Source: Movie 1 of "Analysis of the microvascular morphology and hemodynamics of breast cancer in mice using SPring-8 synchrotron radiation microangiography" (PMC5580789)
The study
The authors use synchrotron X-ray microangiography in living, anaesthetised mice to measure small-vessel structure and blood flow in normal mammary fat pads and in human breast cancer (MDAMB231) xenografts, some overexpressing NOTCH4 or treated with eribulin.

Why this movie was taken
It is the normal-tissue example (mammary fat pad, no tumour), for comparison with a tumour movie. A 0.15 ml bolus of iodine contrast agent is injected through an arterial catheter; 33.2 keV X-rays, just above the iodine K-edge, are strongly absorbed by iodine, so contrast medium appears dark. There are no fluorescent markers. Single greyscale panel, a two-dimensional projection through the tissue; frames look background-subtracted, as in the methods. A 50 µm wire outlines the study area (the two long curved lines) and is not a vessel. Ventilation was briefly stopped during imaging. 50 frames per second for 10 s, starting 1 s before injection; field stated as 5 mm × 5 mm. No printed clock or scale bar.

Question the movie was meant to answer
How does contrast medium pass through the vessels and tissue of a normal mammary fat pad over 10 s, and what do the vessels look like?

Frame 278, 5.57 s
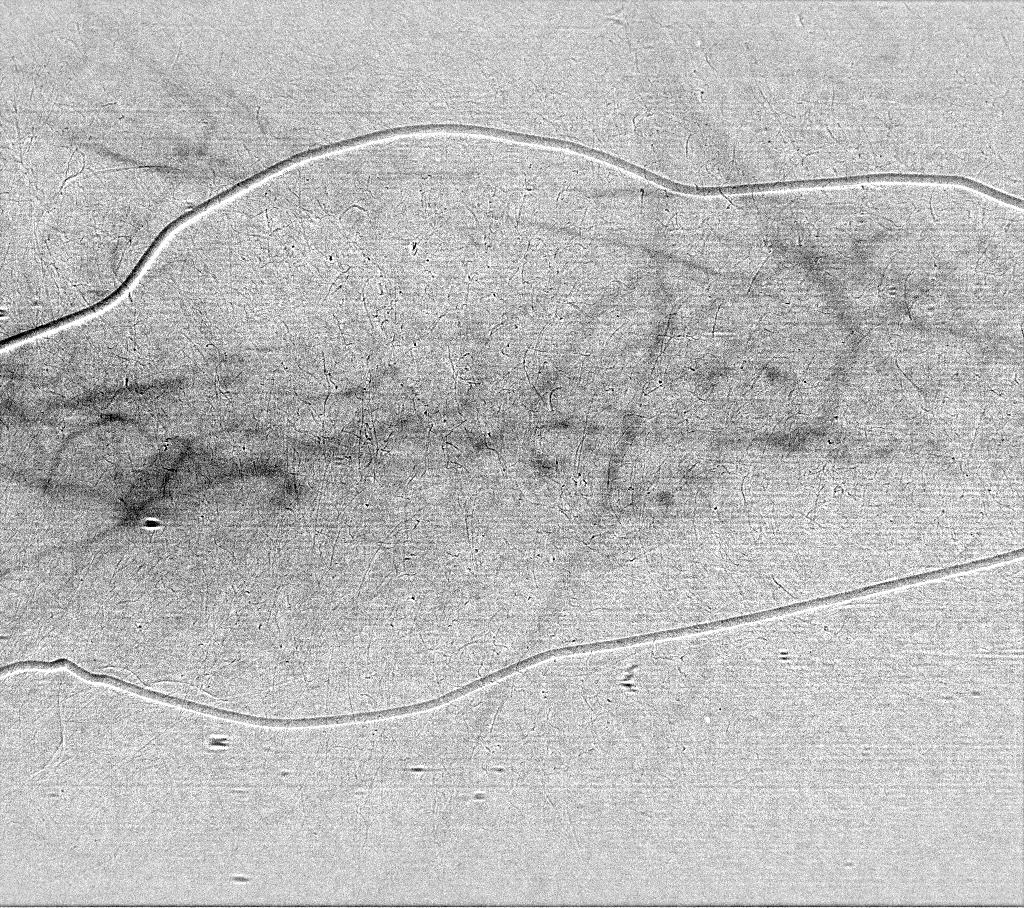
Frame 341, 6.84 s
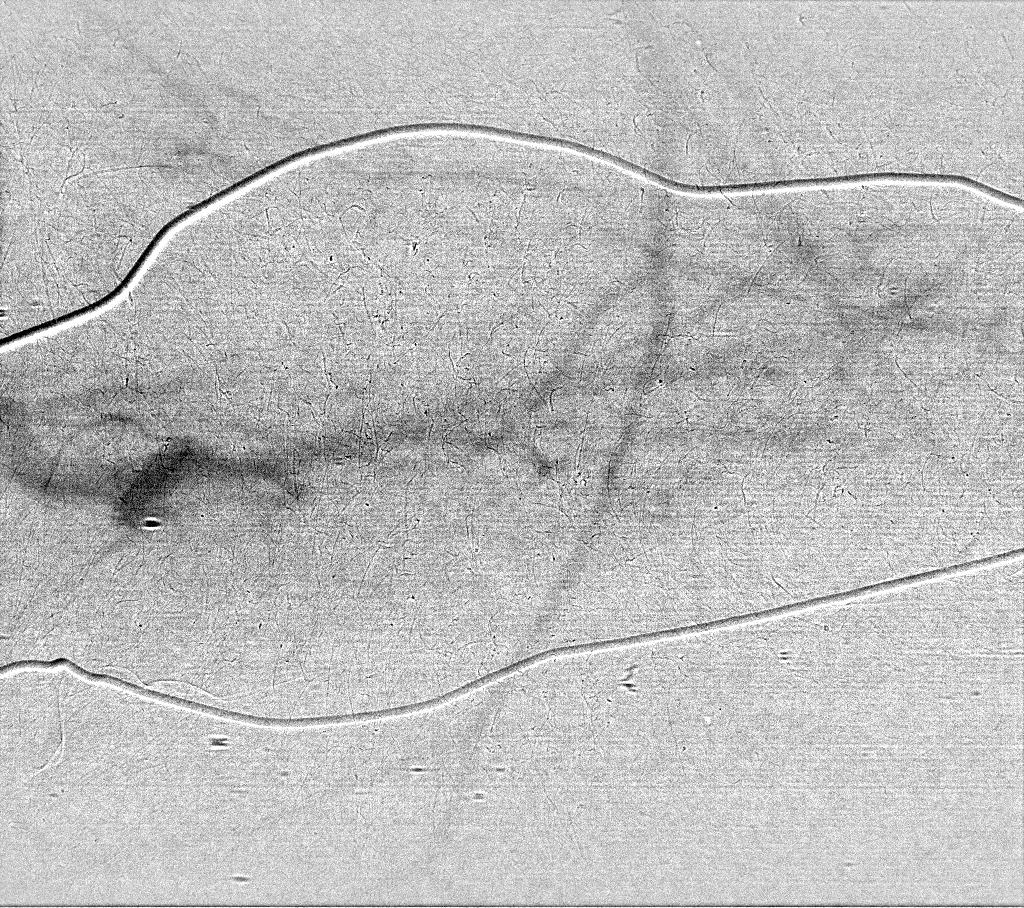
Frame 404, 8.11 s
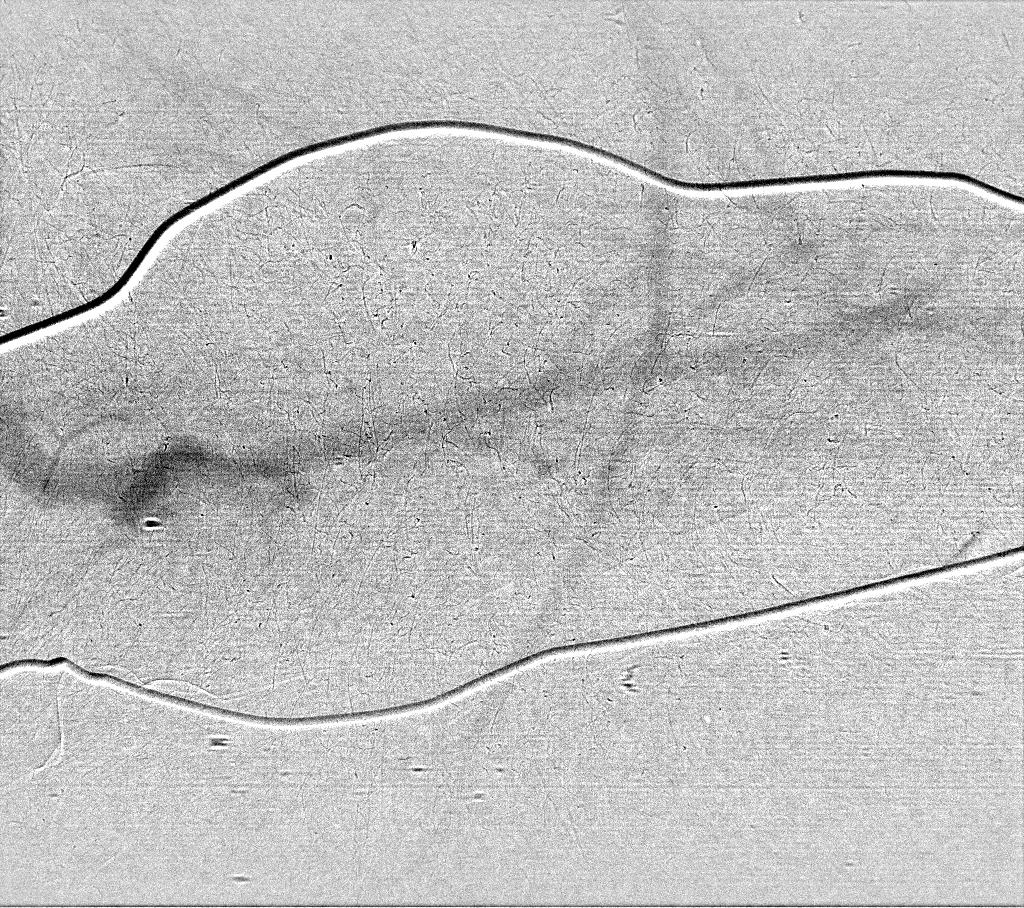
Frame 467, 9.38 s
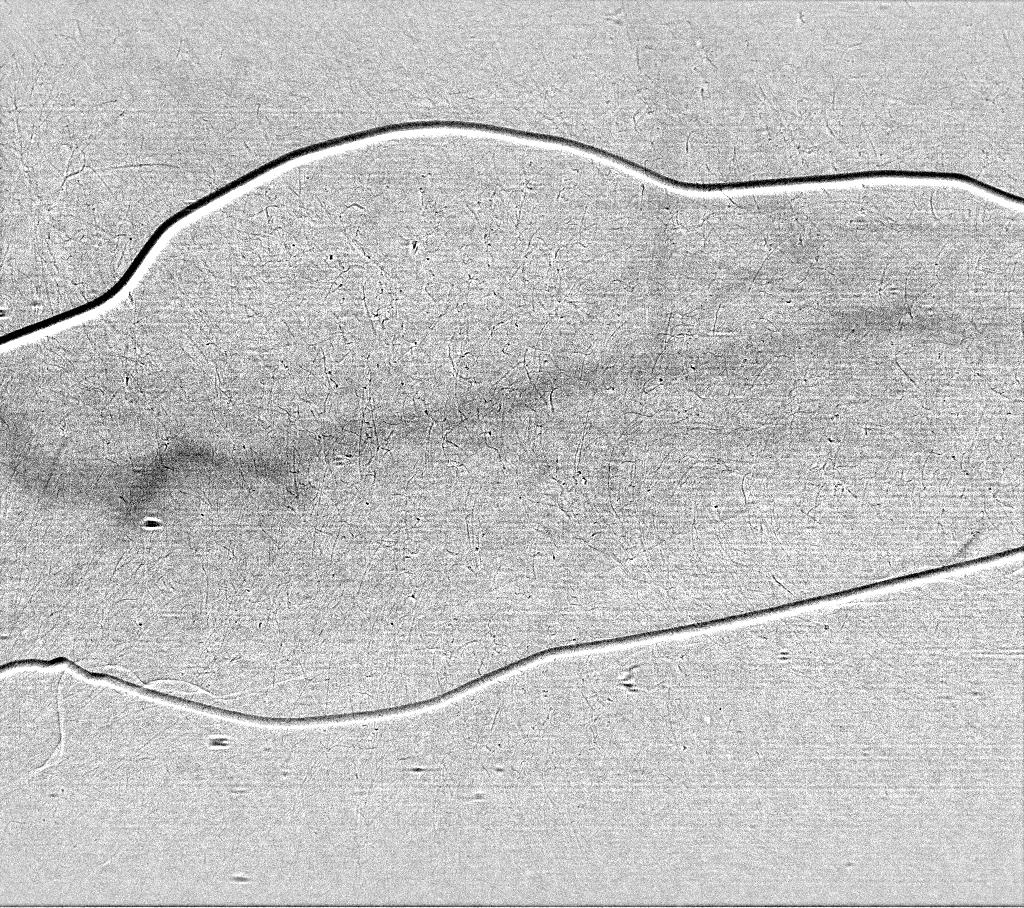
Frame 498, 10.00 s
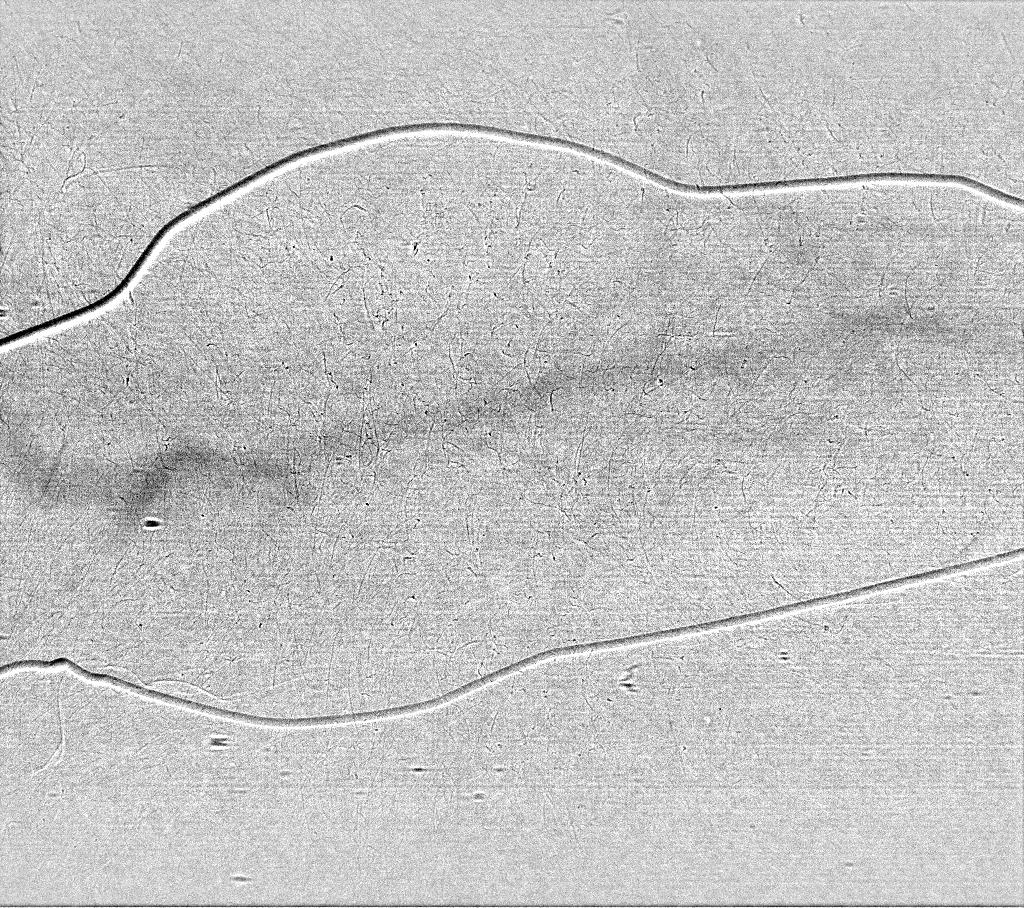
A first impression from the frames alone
The venous trunk also has a blunt, dark end beside the artery's blunt end, suggesting a perforating artery-vein pair. Frames: the darkest part of the late venous system is a short, wide segment that stops abruptly within about one vessel width of the place where the hooked artery began abruptly. Both are darker than the vessels they connect to. Known: a vessel that runs along the beam looks dark and ends bluntly in projection. Inference: an artery and a vein may enter and leave the pad together at this point, perpendicular to the image. The trunk would then have an outlet here, and the paler near-end band would be only one of two drains, which changes the drainage route proposed in the notes.

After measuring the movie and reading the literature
Vein's blunt end is probably an inlet
In one normal mouse mammary fat pad a wide vein begins abruptly about 0.1 mm from where an artery ends abruptly, and the order of filling suggests that blood enters the vein there, so the blunt end is probably not a second drain.

What cannot be tested comes first. No tilted or three-dimensional view exists, so whether either vessel runs in depth is inference, and everything here rests on one vein in one animal.

The observation holds. In the venous phase a wide, dark segment about 40 px across ends sharply at (123,524), 23 px (about 0.11 mm) from the blunt tip of the hooked artery at (106,508). The end is about as abrupt as the vein's own side wall. It is contrast, not a detector fault: it is absent before the bolus and fills from about frame 245. The vein is darkest along the shaft, not at the tip, so there is no end-on spot. The artery's darkness is partly clipping, although before clipping its tip is already darker than the hook at the same width.

The interpretation splits in two. A paired bundle turning out of the plane is plausible, since the ends are adjacent and the vessels follow similar hooked courses. But small venules also converge on the vein tip, so an in-plane confluence is a fair rival.

The second part, that the blunt end is an outlet giving the trunk two drains, is not favoured. Half-filling came at frame 258 at the tip, 263 and 265 along the segment, and 272 in the left band; along the trunk it moved from 255 to 261 to 265 near the segment. Subtracting nearby tissue keeps tip, segment and band in that order, and the tip still precedes the near trunk. The same measurement on the tumour movie's vein recovers the expected direction, from its tapered end to its wide exit. So blood probably enters at the blunt end and leaves by the left band.

Three results weaken this. In tip pixels away from venules the lead is only about 2-2.5 standard deviations. Clearing does not follow a clean sequence. The top of the segment does not lag its middle. Artery direction is unsettled.

The paired ends do not recur in the other movie (0 of 1), which is a tumour in another animal.

The paper restricts blood-flow analysis to the arterial phase, and none of its six figures shows venous drainage. Companion veins with perforating arteries are standard anatomy, 99.2% in human chest CT. This is at most a new case of ordinary anatomy. Micro-CT or a stereo pair would decide.

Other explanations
1. Outlet, so the trunk has two drains (first reader). For: blunt, dark end; near trunk clears slightly before the tip (426 v 430). Against: the tip fills before the segment and near trunk. Likelihood 0.12.
2. In-plane confluence of venules, no depth course. For: venules visibly meet at the tip; the off-venule lead is weaker. Against: visible feeders look far thinner than the 40 px segment, and the end is as sharp as a side wall. Likelihood 0.3; compatible with an inlet.
3. Chance overlap of artery and vein ends at different depths. For: no depth information, no second example (0 of 1 other movie). Against: shared hook course and adjacent ends. Likelihood 0.2.
4. Artefact. Against: absent before contrast, bolus-like curve, present through the venous phase. Likelihood 0.03.
5. Extra darkness from overlap of segment, coil vein and band rather than tilt. Cannot be separated; likelihood 0.35 as a contributor.
Artery direction is unresolved. Lags behind the arterial trunk: hook return 2.8, hook top 3.8, hook left 4.9, tip 3.0-3.5 frames; with a shorter fit window the hook values are 1.3-1.9 and the tip 3.3-4.2. Both hint that the hook fills from the long artery towards the tip, but neither is decisive.

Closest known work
Nearest opened: PMC4766944 (passages), CT of 121 human sides: venous principal perforators nearly always accompany the arterial ones (99.2%). Same: breast-region perforating artery with companion vein. Differs: human internal thoracic vessels, three-dimensional, no filling order. Left as new: only a filling order at one such apparent pair in one mouse fat pad. PMC5580789 (opened): source, same movie, veins not analysed. PMC6354161 (opened by keyword; no match for vein, perforat, lateral thoracic or epigastric): MR angiography of mouse mammary arteries. PMC6328140 (not opened; abstract opening): human axillary veins do not mirror the arteries. Searches in checks found no account for the mouse fat pad, but cover titles and abstracts only.

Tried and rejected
Local-background venous strips were set aside because the side boxes crossed emptying arteries. An early artery width of 23 px merged two arteries; tighter profiles give 11 px. Pixel bootstrap errors were replaced by spatial-block errors, which are up to about twice as large. Washout order was not used as evidence because it is not monotonic. Artery direction from lags was abandoned. Loop2 fills about 11-14 frames after the hook; left open.

